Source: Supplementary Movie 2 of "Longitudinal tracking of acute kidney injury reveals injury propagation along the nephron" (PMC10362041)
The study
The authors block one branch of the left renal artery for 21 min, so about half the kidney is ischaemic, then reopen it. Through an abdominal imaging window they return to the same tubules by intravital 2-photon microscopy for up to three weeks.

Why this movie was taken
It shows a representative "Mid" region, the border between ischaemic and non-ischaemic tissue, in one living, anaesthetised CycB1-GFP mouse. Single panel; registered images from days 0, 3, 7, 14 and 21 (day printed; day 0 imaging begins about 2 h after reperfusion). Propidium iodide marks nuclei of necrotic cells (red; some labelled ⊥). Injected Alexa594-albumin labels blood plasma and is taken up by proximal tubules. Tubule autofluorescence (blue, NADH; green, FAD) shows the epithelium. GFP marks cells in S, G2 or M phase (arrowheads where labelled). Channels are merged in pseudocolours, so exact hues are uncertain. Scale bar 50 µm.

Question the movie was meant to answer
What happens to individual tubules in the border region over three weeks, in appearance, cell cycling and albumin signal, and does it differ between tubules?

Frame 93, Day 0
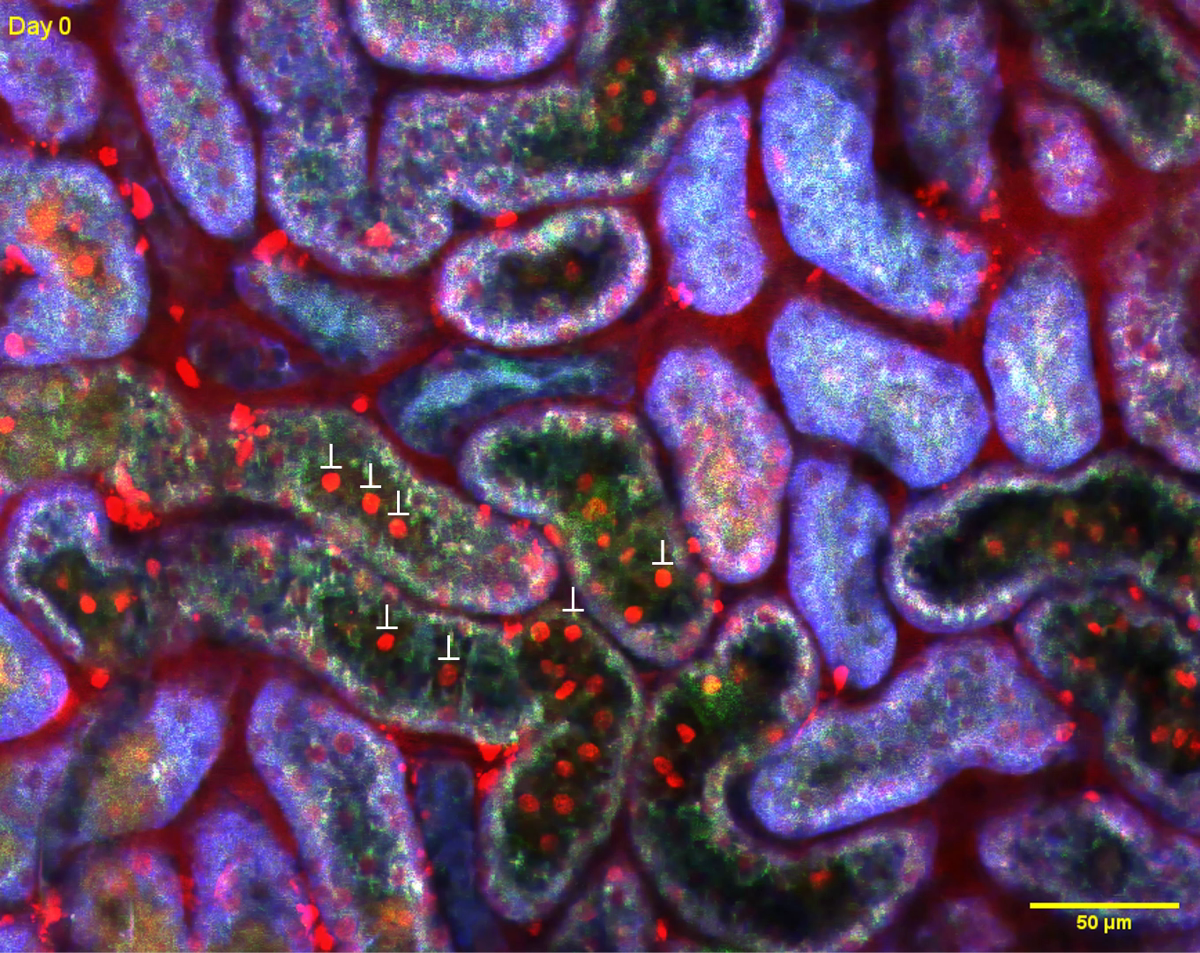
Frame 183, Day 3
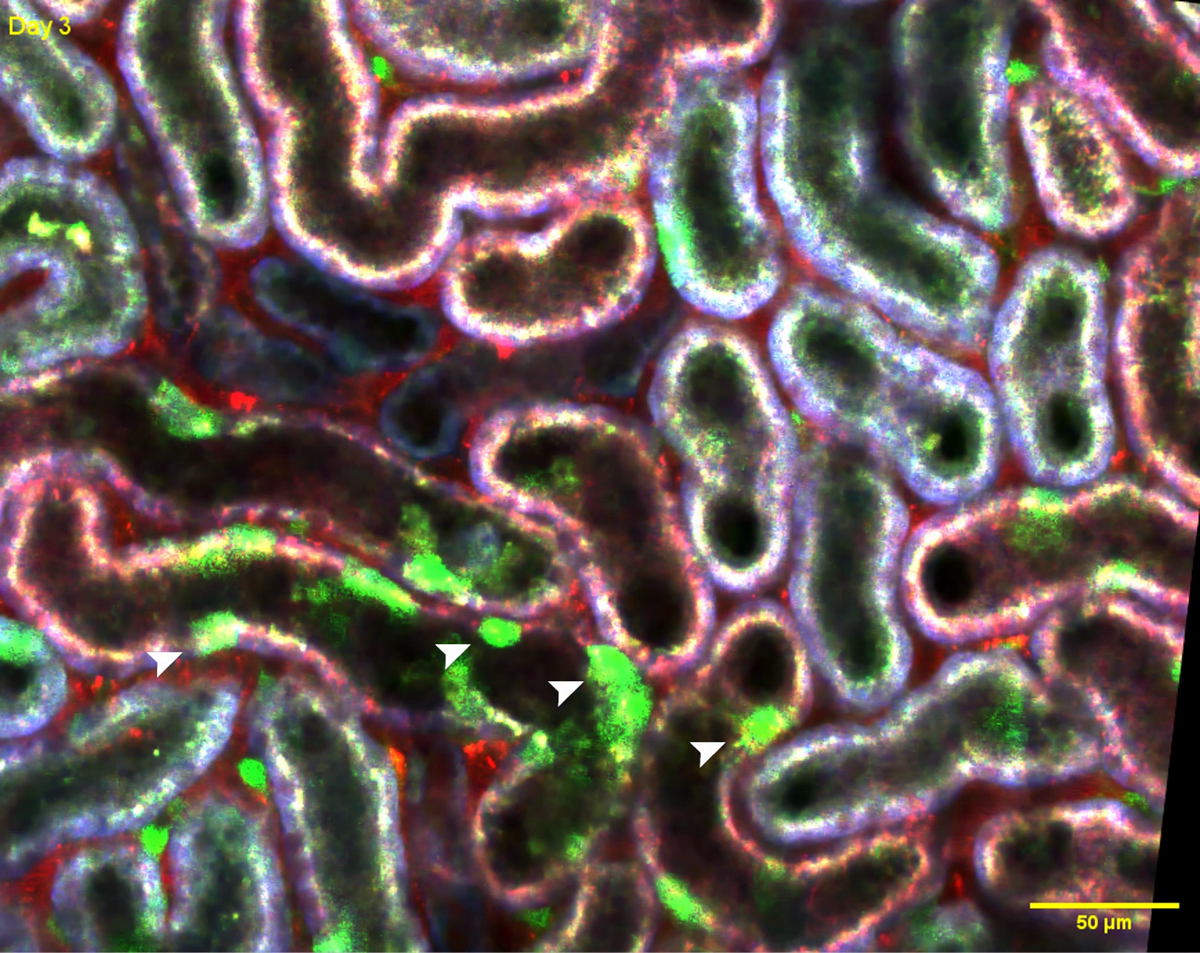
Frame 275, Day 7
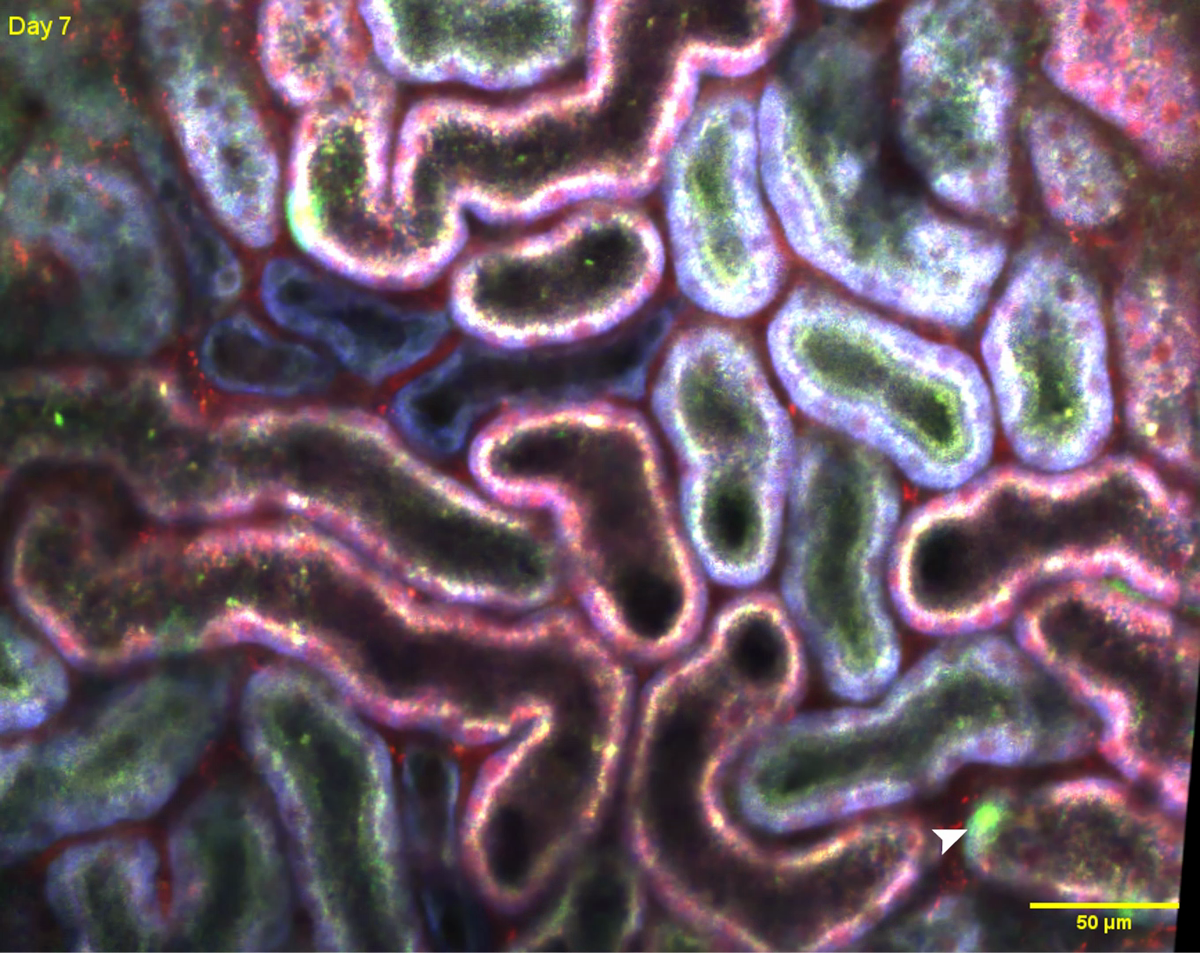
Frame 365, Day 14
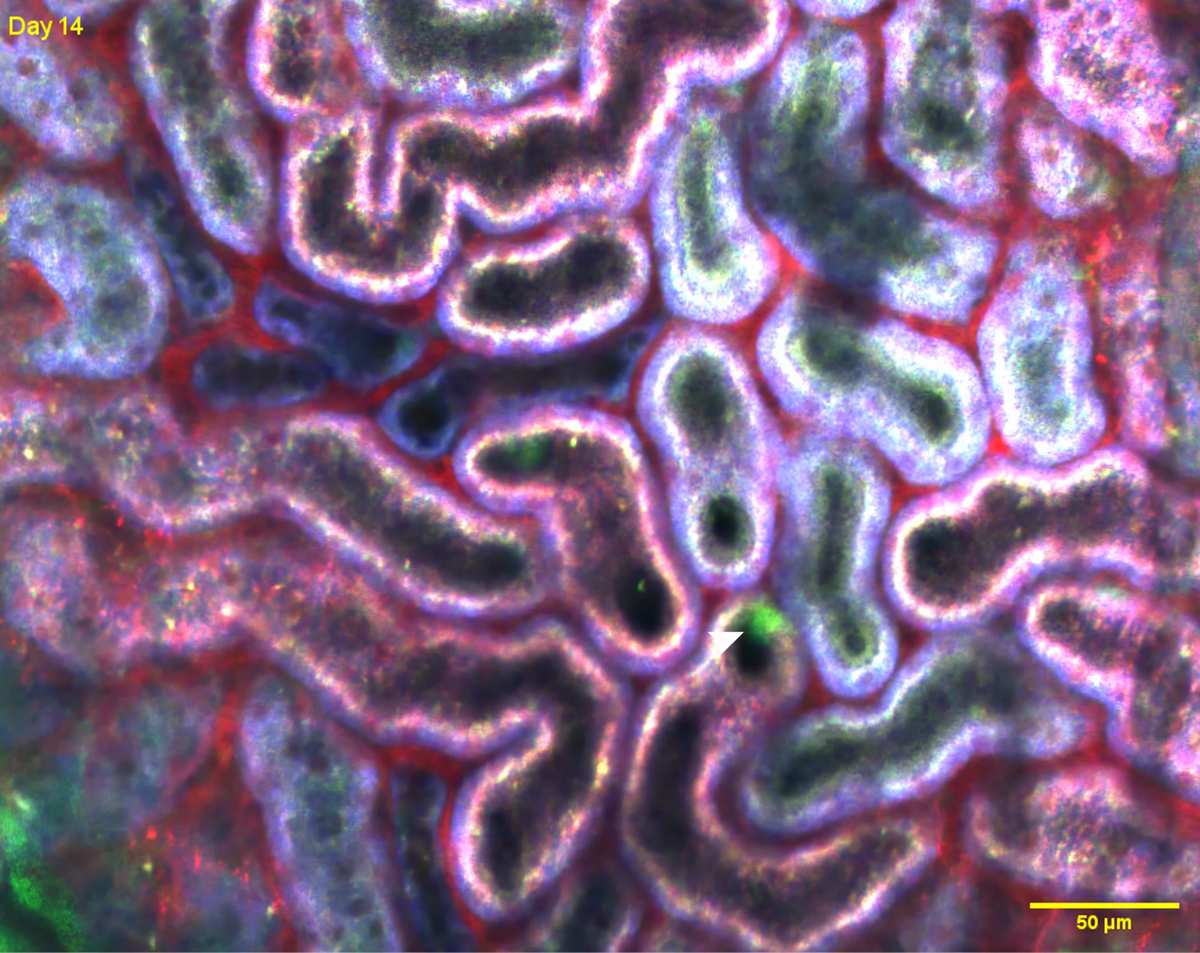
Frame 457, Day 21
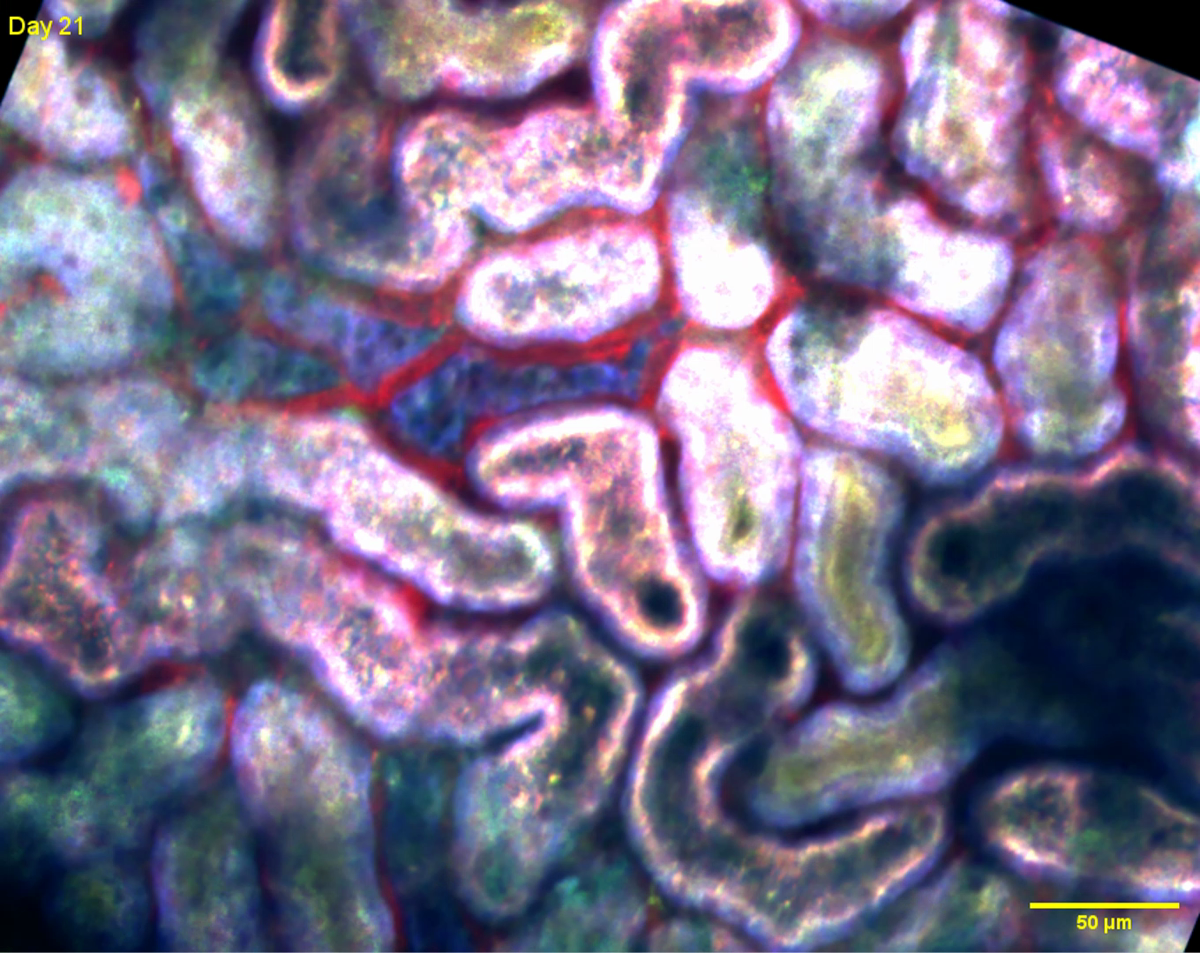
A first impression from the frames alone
The most heavily cycling stretch may temporarily lack the albumin-like apical band. Seen: on day 3 the left part of the lower long tubule and most other thin walls have a clear luminal band, but the stretch toward the bend with the broad GFP patches has a dark, ill-defined wall and little band. By day 7 the GFP is gone and the band runs through the same stretch. Inference: spreading, dividing survivors may lose apical endocytosis and regain it when they leave the cycle. Known: regenerating proximal cells can dedifferentiate. A counterexample is the right-hand injured tubule, whose band continues near or across its GFP patches, so any loss may depend on gap size. Strong GFP could also hide the band in the merge.

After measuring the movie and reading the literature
Regrowing kidney tubule briefly lacks its albumin lining
Three days after injury, one damaged stretch of one kidney tubule has a dim wall without its usual albumin-rich lining and has it again by day 7, and most of the wall there without dividing cells is as dim as the wall with them, so current cell division alone does not explain the loss.

The tests that would settle the mechanism, an unmixed albumin channel, the z-stack, days 4-6 and megalin with Ki67 staining, could not be run. What follows is one tubule in one mouse, one merged image per day.

The lower long tubule was injured unevenly; on day 0 its bend held the densest cluster of necrotic nuclei. On day 3 the left part has a clear apical band, while the middle and bend are dark with broad GFP patches. On day 7 GFP is gone and the band runs through. Measured in 25 µm blocks, red is 232 on the left and 134 in the middle and outer bend on day 3 (p<0.001), and 169 and 182 on day 7 (p=0.49). Thirteen of 15 blocks in the dark stretch, inner limb included, are dim, and none of 9 on the left. The left end loses focus or signal on day 7, which flatters the recovery.

The proposed cause, that cells lose uptake because they are cycling, is at best a minor part. Seven of 9 GFP-poor blocks in the dark stretch are dim, like 6 of 6 GFP-bearing ones, while both GFP-bearing blocks on the left are bright. Compared with their own flanks, 1 of 13 GFP patches is more than 20% dimmer. Against this reading, 10 of 13 patches are slightly dimmer (median -9, p=0.17), 9 of 13 GFP-bearing blocks are dim overall versus 14 of 30 GFP-poor, and in Movie 1 on day 3, 4 of 5 patches are dimmer, two by over 20%. A small effect therefore remains possible. GFP marks only current cycling, so recent division is untested.

Blue autofluorescence falls with red (rank correlation 0.88), and the blue wall is a little narrower. This fits thin, simplified epithelium over a necrotic site, not an isolated loss of endocytosis. Spreading of survivors is inferred. Necrotic density is a weak predictor: the upper bent tubule had eight necrotic nuclei and a bright band, and the right tubule is dim in 9 of 11 blocks with few.

The source paper covers the main point. It cites this field, Fig. 7a day 3 Mid, as thinned epithelium without brush border, and Fig. 7b shows albumin reuptake in recovering tubules back at sham level by day 7. Brush-border loss in injured cells and focal loss of endocytosis after ischaemia are also known. None of its seven figures compares GFP-positive with GFP-negative wall. That comparison is all that is left as new, and it is small.

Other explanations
1. Cells lose uptake while in S/G2/M and regain it on leaving (about 15%, as the main cause). For: GFP covers 0.51-0.55 of two dim walls vs 0.14-0.25 on the left; all 6 GFP-bearing blocks of the stretch are dim; pooled, 9 of 13 vs 14 of 30 blocks are dim; 10 of 13 patches slightly lower. Against: 7 of 9 GFP-poor blocks are equally dim, left GFP-bearing blocks are bright, outer-bend patch brighter than flanks. A minor added effect, or a tie to recent rather than current cycling, is not excluded.
2. GFP hides the band (about 2%). Against: the gap shows in red alone; free GFP cells have red of only 47 and 71 and the left GFP patch 184; GFP-poor wall is dim.
3. Oblique section or depth (about 8%). Against: Fig. 7a, same field and day and apparently another depth or projection, shows the same dark stretch. Not settled without the z-stack; part of the day-7 gain may be focus.
4. Less filtered albumin in this segment: not measured; would not lower blue.

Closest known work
Nearest: PMC10362041, the source (passages opened): same field, GFP with flattening and brush-border loss, and albumin recovery by day 7 per segment. Left as new: only the GFP+ versus GFP- comparison, in one tubule plus a few neighbours.
PMC12179525 (passages opened): vimentin-positive injured human proximal cells lose brush border; HNF4A restores LRP2 (megalin). Differs: no live cycling reporter.
PMC5456377 (passages opened): focal loss of endocytosis after ischaemia-reperfusion in rats with megalin preserved. Differs: cystatin C, no cell-cycle marker or tracking.
PMC5890293, PMC10107692: abstracts in search only, not opened.

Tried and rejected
GFP masking. Cycling cells strongly and selectively dim (1 of 13 patches). Necrotic-nucleus count as predictor: weak, rho -0.19 to -0.35. Movie 3 as a repeat: not testable. My first statement of no GFP+ deficit was too strong: unpaired values were slightly lower in 3 of 4 zones and Movie 1 day 3 had 2 of 5 patches over 20% lower, so it was narrowed.

